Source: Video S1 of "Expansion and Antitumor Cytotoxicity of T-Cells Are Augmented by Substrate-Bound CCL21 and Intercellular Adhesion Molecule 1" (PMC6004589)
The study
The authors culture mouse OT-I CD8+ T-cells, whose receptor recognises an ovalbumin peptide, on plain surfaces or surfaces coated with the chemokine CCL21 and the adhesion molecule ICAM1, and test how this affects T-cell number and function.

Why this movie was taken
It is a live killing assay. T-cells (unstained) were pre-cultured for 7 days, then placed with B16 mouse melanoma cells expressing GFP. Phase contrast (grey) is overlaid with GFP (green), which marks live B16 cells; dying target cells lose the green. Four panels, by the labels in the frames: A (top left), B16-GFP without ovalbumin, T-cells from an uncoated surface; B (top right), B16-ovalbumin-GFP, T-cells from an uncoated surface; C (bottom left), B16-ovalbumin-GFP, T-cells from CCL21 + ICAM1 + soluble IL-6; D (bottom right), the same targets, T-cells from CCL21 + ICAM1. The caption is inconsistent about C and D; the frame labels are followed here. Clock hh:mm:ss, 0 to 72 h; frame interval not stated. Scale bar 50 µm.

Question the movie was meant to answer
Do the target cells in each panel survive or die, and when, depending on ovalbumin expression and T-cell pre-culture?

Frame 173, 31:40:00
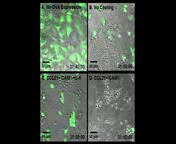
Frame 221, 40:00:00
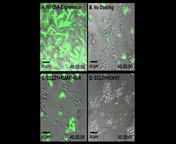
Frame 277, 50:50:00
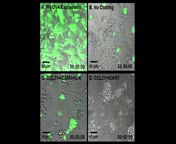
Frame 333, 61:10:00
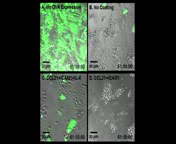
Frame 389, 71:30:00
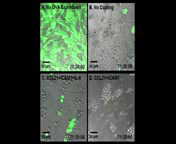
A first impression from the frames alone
Surviving ovalbumin-bearing targets persist for tens of hours without a clear productive division. Frames: C's dim middle cell can be followed at nearly the same place from about 31:40 to 72:00, alive by its GFP but giving no daughters. B's last two cells also remain single from about 56 h to the end, with open space around them. Over the same period A's antigen-free cells become confluent. Established: B16 cells normally divide well within such a period, and T-cell interferon-gamma and TNF can arrest melanoma growth. Inference: the T-cells may control survivors by arresting them as well as by killing. If so, an endpoint GFP count would miss a second effector function. Sublethal damage or loss of daughters to killing could give the same picture.

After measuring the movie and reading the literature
Surviving tumour cells: arrest not shown
Of four separate melanoma cells that stayed green to the end under T-cell attack, three showed no visible split and one became two bodies, which is too few, at too low a resolution, to say that T-cells stopped them dividing.

Are the few ovalbumin-bearing melanoma cells that outlast the T-cells held in growth arrest? The tests that could decide it are missing: single-cell division counts, a matched no-T-cell movie, a cell-cycle marker and cytokine blockade. Even the simplest control failed, since at about 7 µm per pixel I could not reliably recognise divisions in early panels A and C.

What can be counted is small. Of 22 green objects tracked from frame 175 in B and C, seven remain at frame 396, the last frame before essentially repeated images. Four are separate and traceable. Three of the four show no visible split; one of the four, C's upper survivor, becomes two bright bodies at 63-65 h, by division or by death. Of the three, one is clipped by the panel edge, one is at times bilobed with T-cells on it in the sharper published figure, and the third, the dim C cell, is not an undisturbed cell.

That dim cell was once bright. Its green fell from 94 to 25 between about 11 and 24 h while the nearby column and panel A did not fall. I first read it as a dead remnant. Against that, its green partly returns, its phase brightness fades and its area holds, as in a damaged cell that flattened again. Its state is undecided; GFP alone does not settle it.

Panel A is the wrong yardstick, being another line. The paper's own ovalbumin cells without T-cells have apparent doubling times of 28-44 h (bars read by eye; calculation). Three unsplit cells over about 115 cell-hours should give 1.8-2.9 divisions, with a 6-16% chance of none, before allowing for having picked the unsplit ones. With A's rate it would be 3%, and B upper and the C column do fail to expand, so some arrest remains possible (about 20%).

The paper shows and plots survivors (Figs 4, 5, S3), measures granzyme B, FasL and PD-1 on T-cells but no target division or cytokine (Figs 6, S4), and follows tumour volume in mice (Fig. 7). The idea itself is known: killing plus growth slowing in OT1/B16 gels (nearest), IFN-gamma-dependent G1 arrest of B16F10, quiescent melanoma survivors in co-culture. Reversible sublethal injury of B16F10/OVA is also known.

Conclusion, for these four objects only: persistence is seen; injury, death and division are inferred; arrest and its cause are untested, and nothing new is established.

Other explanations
1. Cytokine (IFN-gamma/TNF) arrest, about 20% as a real contributor. For: known in B16F10 in mice and suggested in OT-1/B16 gels; B upper and the column do not expand. Against: C upper becomes two (possibly a division). Untested: no cytokine, cell-cycle or blockade data. A is not a control for it, since antigen-free targets should not trigger OT-I cells (established knowledge).
2. Sublethal perforin injury with recovery: over 90% of OT-1 contacts with B16F10/OVA are survived in 3D culture. Fits C dim's fall and partial return of green and T-cells on B upper. Not separable from rival 1.
3. C dim is a dead remnant: about even odds. For: over half its green lost, position fixed. Against: partial recovery, lost phase brightness, steady area.
4. Daughters killed or leaving: possible for the clipped edge object and the column; not excluded.
5. Slow baseline of the ovalbumin line: 28-44 h apparent doubling; counts may miss merged cells, so true doubling may be faster, which would favour rival 1.
6. Artefact: codec skips and repeated end frames exaggerate stillness but do not create the objects.

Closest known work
Nearest: PMC10384826 (opened in passages): OT1 T-cells with SIINFEKL-presenting B16 cells in collagen-fibrin gels; best fit to the main data has killing plus growth slowing (0.76 to 0.12 per day). Same cell pair and idea; differs in 3D, population counts and modelling, with the best model depending on dataset. What is left as new here: nothing established; only single-object tracks on a flat surface, which are inconclusive.
PMC10173735 (opened in passages): B16F10 in mice, FUCCI images from Matsushita et al.; IFN-gamma-dependent G1 arrest. Same hypothesis and the proposed reporter; in vivo.
PMC11956947 (preprint, opened in passages): A375 survivors of T-cell co-culture are quiescent, held by IFN-gamma; human cells, weeks.
PMC7067802 (opened in passages): IFN-gamma/TNF senescence controls cells that escape killing, mainly RT2 cancers.
PMC8410835 (opened in passages): reversible sublethal damage of B16F10/OVA by OT1 cells; the injury rival.
PMC9103004 (listing only): cytokine-induced senescence in melanoma.

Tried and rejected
Bleaching as cause of C dim's fall: rejected, neighbours and A do not fall. "C dim is simply dead": weakened to about even odds by partial green recovery and lost phase brightness. Shape self-correlation as a dead/alive test: not discriminating in green (0.84-0.95 at lag 30). Counting divisions in early A and C as positive control: failed. A's area growth as main baseline: rejected, another line, mixes spreading with number, saturates; it would give a 3% chance of none. Automatic fate table: swaps identity when objects meet or vanish beside another (e.g. C top left relabelled as C upper), so corrected by eye. Column cell counts: not resolvable. Frames after 396: repeats.

